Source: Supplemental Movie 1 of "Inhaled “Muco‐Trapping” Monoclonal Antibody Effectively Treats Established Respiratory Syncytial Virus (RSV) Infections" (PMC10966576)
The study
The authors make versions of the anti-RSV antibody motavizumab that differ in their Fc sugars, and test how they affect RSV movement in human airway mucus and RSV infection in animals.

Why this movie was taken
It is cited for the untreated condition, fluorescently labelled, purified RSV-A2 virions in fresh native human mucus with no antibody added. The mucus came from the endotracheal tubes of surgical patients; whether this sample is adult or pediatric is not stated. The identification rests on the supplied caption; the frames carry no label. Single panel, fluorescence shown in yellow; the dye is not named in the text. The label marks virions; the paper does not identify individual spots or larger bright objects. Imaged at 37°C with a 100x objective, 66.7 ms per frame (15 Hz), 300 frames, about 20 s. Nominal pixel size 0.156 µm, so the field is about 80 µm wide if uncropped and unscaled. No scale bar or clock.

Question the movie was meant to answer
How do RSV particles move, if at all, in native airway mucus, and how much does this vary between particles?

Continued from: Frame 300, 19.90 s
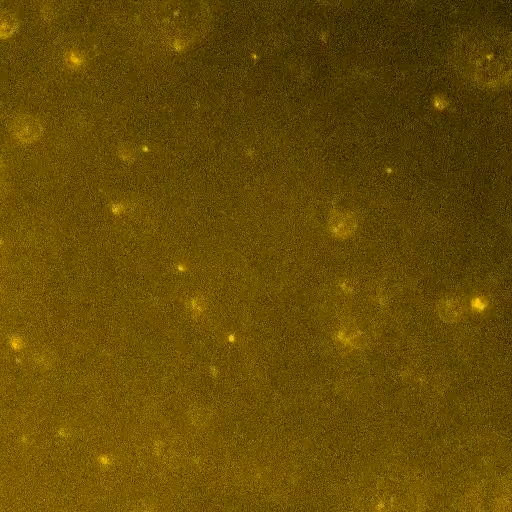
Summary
RSV virions in airway mucus are driven by thermal motion through a hydrated mucin gel, with pores of roughly 100-500 nm in other work (PMC8941132). Mesh crowding and brief adhesion can slow them, as can their own size or shape. From 0.00 s labelled particles lie at several depths, and by 2.00 s they have moved in different directions; no significant common drift builds up over 20 s. If the nominal scale applies, traceable particles diffuse on average about 8 times slower than a 200 nm sphere in water over 0.07-0.3 s, and about 12 times slower over 2-2.5 s. A few cover near-water distances for short periods: lower-mucus particles at 11.4-14.24 s, and one between two discs at 17.97-18.90 s. Their single steps, about 0.4-0.5 µm against 0.9 µm in water, show they remain hindered, and the runs are largely chance. Particles repeatedly sharpen and blur at different times, as expected of diffusion in depth; small shared focus shifts cannot be excluded. At 19.90 s most remain slowed but not trapped, with no clear evidence of particles binding each other.

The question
Partly answered. Most traceable RSV particles move by hindered diffusion in this mucus without added antibody. The bright right-hand particle ends under 3 µm from its start (0.00, 9.58, 13.51, 17.70, 19.90 s), against roughly 16 µm expected in water. Variation is real: the middle 90% of 141 tracks range from about 4 to 24 times slower than water, more spread than chance allows. How much reflects mucus rather than particle size is unresolved; an RSV filament of average length (about 1.5 µm by 130 nm, PMC6116276) would by itself diffuse nearly threefold slower than the reference sphere. Tracking favours in-focus particles, fast ones leave focus, and there is no water control. One sample cannot show donor variation or antibody effects.

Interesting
1. Slowing rises only modestly from 0.46 s (about 9-fold) to 2.5 s (about 12-fold). The mucus may act more like a viscous, weakly elastic fluid than tight cages, perhaps because it is dilute or its mesh is wide. Confidence: moderate, because losing fast particles exaggerates slowing at long times. Test: size-matched PEG-coated beads in the same mucus and in buffer.

2. Particles differ in diffusivity, but brightness does not predict it. If brighter objects were simply larger clusters they should be slower, so local mesh, adhesion (including through the donor's own anti-RSV IgG) or filament shape may matter more. Confidence: low, because defocus alters brightness. Test: 3D tracking with shape-resolved virions, then IgG depletion or mucolytic treatment.

3. Faint points within broad haloes at top, upper right and lower right hold nearly constant positions from 0.00 to 19.90 s, while a mobile particle passes over the upper-right one at 18.90-19.17 s. They may be trapped virions, material on glass, or dust in the optics. Confidence: high that they stay put, low on cause. Test: move the stage, and image virus-free mucus.

